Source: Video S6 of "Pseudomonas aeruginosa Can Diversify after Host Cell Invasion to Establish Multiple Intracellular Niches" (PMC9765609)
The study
The authors examine how the bacterium Pseudomonas aeruginosa lives inside epithelial cells, using cultured human corneal and bronchial cells, bacterial reporter strains and mutants, antibiotics, and infected mouse corneas.

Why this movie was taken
It is part of the in vivo work. The cornea of an anaesthetised Lyz2cre+/mRosa-DTR mouse was scratched with a needle, inoculated with wild-type P. aeruginosa (mPAO1 carrying pMG055), and imaged live, without fixation, by confocal microscopy at 15 h postinfection. Host cell membranes carry a red fluorescent protein (they look magenta here); myeloid-derived cells are green/yellow; bacteria constitutively make the blue protein EBFP2, pseudocolored cyan. EBFP2 marks all the bacteria and does not report a particular gene state. Single panel, a cropped inset region, 15 frames. Frame interval and scale are not given, and it is not stated whether the frames step through time, depth or both, so changes between frames may reflect a change of focal plane.

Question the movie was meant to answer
Where are the bacteria relative to the host cell membranes in the living cornea, and what shapes and behaviour does their signal show?

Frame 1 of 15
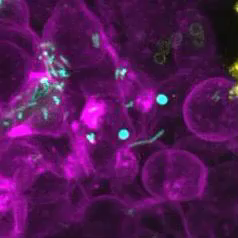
The system is an injured corneal epithelium with *P. aeruginosa* living in it. Healthy corneal epithelium is a stratified barrier that normally keeps bacteria out. The needle scratch breaches it, and this species can then enter epithelial cells. Other work in cultured cells describes a stationary vacuolar population and a motile, dividing cytoplasmic one that expresses type III secretion (PMC12339937). Membrane fluorescence outlines the host cells, EBFP2 shows every bacterium whatever its gene state, and the myeloid label marks recruited phagocytes. The companion wide recording (Movie S4) gives this field a clock and a scale: frames are about 6 min apart and the field is about 46 µm wide.

At 15 h the tissue is colonised and disturbed. Some epithelial cells keep angular borders, while smooth spheres about 12 µm wide are probably swollen cells or large membrane blebs, which this species induces through ExoS (PMC3776860). Rod-sized bacteria crowd within and along one membrane-bounded cell, and smaller groups lie elsewhere, some against membranes. One bent thread, about 8 µm long, could be a filamentous bacterium or a chain. Two round bodies, 2–2.5 µm wide and far wider than a rod, are probably vacuoles packed with bacteria, as the authors suggest for such puncta; rounded bacteria are possible, since no vacuole membrane is labelled. Strong myeloid signal lies only at the margin, beside a dark gap, with faint ring-shaped outlines of that label over nearby epithelium. A view through tissue thickness cannot prove that bacteria are inside cells.

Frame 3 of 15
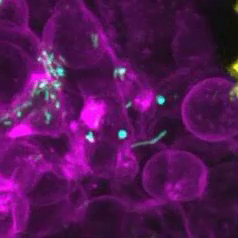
Within the infected epithelium, the bacterial populations change over about 12 min while their host cells hold still. In the crowded membrane-bounded cell, a hazy mass of signal gives way to more separate rods, and the rod beside the membrane junction changes angle and partly returns. The rounded cells keep their outlines and the tissue hardly shifts, so swelling of the host is not driving this. Small swings fit bacteria jostling or twitching in a confined space. In cultured cells, cytoplasmic *P. aeruginosa* twitches at about 0.07 µm/s (PMC6703432), so in 6 min a free bacterium could move many micrometres and be replaced by another. A slow depth drift could also bring different rods into view; the faint group in one rounded cell fades, which could be either.

The bent thread keeps its bend and its outer tip shifts by only about half a micrometre. It therefore behaves as one stiff, connected unit, probably a filamentous bacterium or chain that is held in place.

Both round bodies shrink together, from about 2.4 to 2.1 µm, and dim. That fits packed vacuoles losing EBFP2 signal or leaving the imaged depth. The faint ring-shaped outlines in the myeloid channel are gone within one frame, so they were probably passing cells, fragments or debris; the strong myeloid signal stays at the margin.

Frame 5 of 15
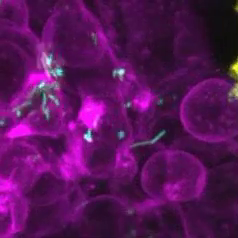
The bacteria keep rearranging against a nearly static epithelium, and some now look mobile. A rod appears beside a membrane junction in the interim and is gone by this frame; another shows brightly along the arched border of a cell below for one frame. The equally slender bent thread and the cluster beside the bright membrane mass persist. Since frames are about 6 min apart, a rod that comes and goes in one frame has either moved at least its own length by twitching or swimming, or crossed the edge of the imaged depth. In the crowded cell, scattered short rods give way to fewer elongated, branching lines, probably bacteria realigning or lying end to end; division is not shown.

The two round bodies fade steeply over these 12 min, one losing nearly 90% of its signal and the other about two thirds, leaving one faint speckle and one small patch. The thread loses only about 5%, so uniform photobleaching does not explain it. Bodies leaving the imaged depth would fit. So would loss of EBFP2 by lysis or escape from a vacuole, or bleaching that is strongest in dense bodies: in the wider field (Movie S4), another dense bacterial mass also loses its glow and resolves into rods while its depth is still imaged. Myeloid cells stay at the margin, with no visible engulfment here.

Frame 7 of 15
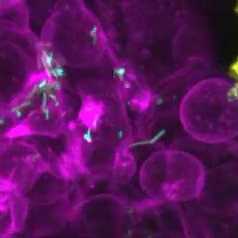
The infection looks split between bacteria that stay put and a few that come and go, while the host cells barely change. The branched lines in the crowded cell, the cluster beside the bright membrane mass and the bent thread all keep their places over about 12 min. That is long enough for a freely twitching bacterium to cross much of a cell, so these are probably packed together, attached or enclosed by membrane. Along the nearby junction, by contrast, one small bacterial spot is lost and a bright rod appears briefly just above it, leaving only a faint patch. This could be one bacterium moving along the border, but two different bacteria would look the same.

A short rod or pair inside the upper cell's outline, which had been dimming since the start, brightens again and holds. With membranes nearly unchanged, a bacterium shifting or turning is more likely than a step in depth, though depth is not excluded. The remnant of the round body near the thread keeps dwindling, to little more than a rod's width, so its packed bacteria or their EBFP2 are nearly gone from view. In cultured cells, vacuolar bacteria are largely stationary and cytoplasmic ones can be motile (PMC12339937); constitutive EBFP2 cannot assign these groups to either compartment.

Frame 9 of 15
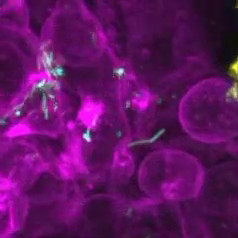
Bacteria keep turning over at single sites while the main groups and the host cells hold. Inside the upper cell's outline, the short rod or pair stays bright for one more frame, then drops abruptly to a faint trace. Nearby membrane barely changes across that step, which argues against a large depth shift and makes movement, sideways or in depth, more likely; at 6 min per frame its path cannot be followed. A small rod also appears between the junction and the bright membrane mass beside it; nothing links it to the lost one.

In the crowded cell, the central branch persists, but the outer one becomes a thinner, more continuous line along the cell's edge, ending near a compact bright spot. Bacteria may be aligning against the membrane, with the spot perhaps a rod turned end-on. The shorter branch breaks into beads, suggesting separate bacteria rather than one filament, although division is not visible. The bent thread keeps its shape and only drifts with the tissue, so active sliding gains no support. Of the two round bodies, one fades almost completely and the other stays as a faint spot.

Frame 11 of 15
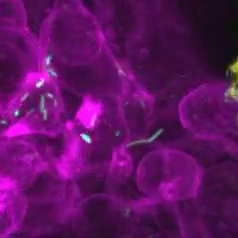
The bacteria in the crowded cell now resolve into separate rods lying between its membrane borders. The line along its edge breaks into short segments, so it was probably several bacteria in a file, and the central branch looks like two rods of about 2.5 µm end to end. Between the upper cells, a hazy cluster likewise becomes two distinct rods.

Host membranes change too. The membrane mass beside the junction opens over two frames into a rim around a darker interior, with a faint rod along it, while the large rounded cell becomes more angular and the bright bacterial cluster at the junction fades. Such coordinated change favours depth, although host remodelling is possible. The side view of the companion recording (Movie S4) supports this: the tissue drifts so that its deepest layers steadily leave the imaged volume, and overlapping bacteria are thinned out as they go.

The bacterium below the central membrane mass changes from upright to oblique by frame 10, then stays there. It may have pivoted, or an upright rod lying over an oblique one may have left the imaged depth. The bent thread persists unchanged, as expected if it lies at a shallower level that is still imaged. Myeloid cells remain marginal, without clear engulfment.

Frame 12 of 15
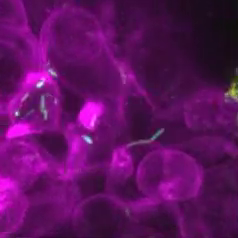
The infected epithelium is probably seen at a shallower, thinner depth here, because host cells in several places change together. The large rounded cell beside the myeloid cells loses its sharp rim, dark spaces open below the crowded cell and beside the junction, and the arched cell below shows more of its border. The marginal myeloid signal also shrinks by almost half. Rapid swelling or membrane loss could do this to one cell, but is less likely across several while the neighbouring rounded cell stays intact, and the companion side view shows deep layers leaving the imaged volume.

Against that shift, the rods in the crowded cell keep their places and angles, as expected if they are held within its membrane borders and lie shallow enough to remain in view. The last spot of the round body near the thread disappears, as does the faint rod inside the junctional rim, and the upper of the two rods between the upper cells fades; none of these losses shows motility.

The bent thread's inner arm dims by about a fifth, so the outer arm, brighter from the start, stands out more, with the change at the bend. The arms may lie at different depths, or be bacteria joined end to end; no septum is resolved.

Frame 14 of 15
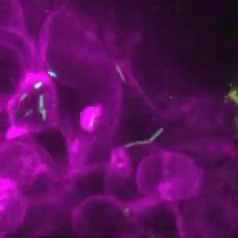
A rod-shaped bacterium is changing position or depth at the membrane junction between the upper cells: it sits lower and nearly upright first, then a slightly longer, oblique rod lies about 3 µm higher along the border. One bacterium twitching or swimming along the membrane would easily cover that in 6 min, but the junctional membrane also thins and the rounded cell near the myeloid cells fades further, so a second bacterium exposed as deeper layers are lost is equally plausible.

Below the central membrane mass, the oblique bacterium shortens and then vanishes. This stepwise loss looks like a rod leaving the imaged depth; sudden lysis is less likely. In the crowded cell, the edge spot and the faint arc opposite it disappear, while the central pair and the bright upper rod hold their places, probably confined or attached. The myeloid signal at the margin shrinks again, in step with the lost host rims, so it need not mean that phagocytes are leaving.

The thread keeps its bend and length, with its inner arm still the dimmer one. Its persistent sharp bend still allows a filament or a chain.

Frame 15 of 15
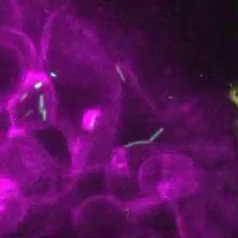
Most bacteria hold still in this last interval while the host membranes around them change slightly. In the crowded cell, the central pair and the bright upper rod keep their places and angles, and a faint rod near its edge dims a little. The membrane at this cell's lower corner shrinks, the dark space beneath it widens, and part of the rounded cell's rim fades. These scattered host changes fit continued loss of deep layers better than one cell remodelling, although slow tissue movement is possible.

The rod at the upper junction also stays put for 6 min, so continuous swimming or twitching gains no support. The bacterium just outside the crowded cell shortens to a compact body, probably by tilting or partly leaving the imaged depth. The bent thread persists, and its inner arm brightens until the two arms nearly match. Depth or tilt explains that more easily than two cells of different brightness, but the thread is still either a filament or a chain.

Overall, bacteria lie within membrane outlines and along cell borders, probably confined or attached. Myeloid cells remain marginal, and true intracellular position and motility stay unproven.

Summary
*P. aeruginosa* occupies an injured corneal epithelium, imaged live 15 h after infection. Scratching breaches the stratified barrier; from other work, the bacteria can then enter epithelial cells and live in vacuoles or the cytoplasm (PMC12339937). The companion wide recording (Movie S4), whose clock matches this field frame for frame, shows a time-lapse of about 6 min per frame, 1 h 26 min in all. Its side view shows the deepest tissue gradually leaving the imaged volume.

In frame 1, bacteria crowd within and beside one membrane-bounded cell, with smaller groups along borders elsewhere. Some host cells are rounded, probably swollen or blebbing. Two bright round bodies, 2–2.5 µm wide and probably bacteria-filled vacuoles, shrink to small patches by frame 5 (about 25 min); one fades out by frame 10, the other by frame 12. Through frames 5–9 the crowded mass gives way to branching lines, which resolve into separate rods by frames 11–12. The central pair and bright upper rod then hold their places to frame 15, while single rods elsewhere appear, tilt or vanish. A bent thread, about 8 µm long, persists throughout. Host membranes and the marginal myeloid signal change together from frames 10–12, as expected when depth is lost. Myeloid cells stay marginal, with no clear engulfment.

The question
The movie answers this partly. Location is shown best: bacteria lie within the membrane outline of one cell (frames 1–15, clearest in 12 and 15), along junctions between cells (frames 1, 5 and 15) and, as the thread, beside a small cell. Overlap supports an intracellular position, especially in the crowded cell, but does not prove it. Shapes include separate rods of about 2.5 µm, dense clusters, a long bent thread and, early on, two round puncta that fit vacuoles. Behaviour is mostly stationary: cytoplasmic bacteria in culture twitch at about 0.07 µm/s (PMC6703432), far enough in 6 min to cross a cell, yet the thread and the main rods keep their places for many frames. Bacteria along the bleb rim in Movie S5 rearrange more between frames. Rods that come and go here (frames 3–9) may be motile; later losses (frames 10–15) are probably depth. Constitutive EBFP2 cannot distinguish vacuolar from cytoplasmic bacteria.

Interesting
1. The bent thread is about three rod lengths long and keeps its bend in frames 1–15. It could be a filament whose division is blocked by host stress, or a chain. Confidence is high that it is one connected object, low on which kind. A bacterial membrane dye, or an SOS-response reporter or mutant, would test this.

2. The crowded cell holds many rods while neighbours hold few, and several keep their angles in frames 12–15. This could mean replication inside one permissive cell, or repeated entry into a damaged one. Confidence in the unevenness is moderate, since depth is lost over time. Depth-corrected z-stacks, mixed-colour inocula and a viability dye would separate these.

3. The two round bodies lose most of their signal by frame 5, while the thread loses about a tenth. They could be vacuoles whose bacteria lyse, disperse or bleach, or bodies leaving the imaged depth. They are wider than the roughly 1 µm vacuoles measured in cultured corneal cells (PMC3776860), though glare may enlarge them. Confidence is moderate that they are vacuoles, low on why they fade. Raw z-stacks come first, then vacuole-membrane labels and type III secretion mutants.

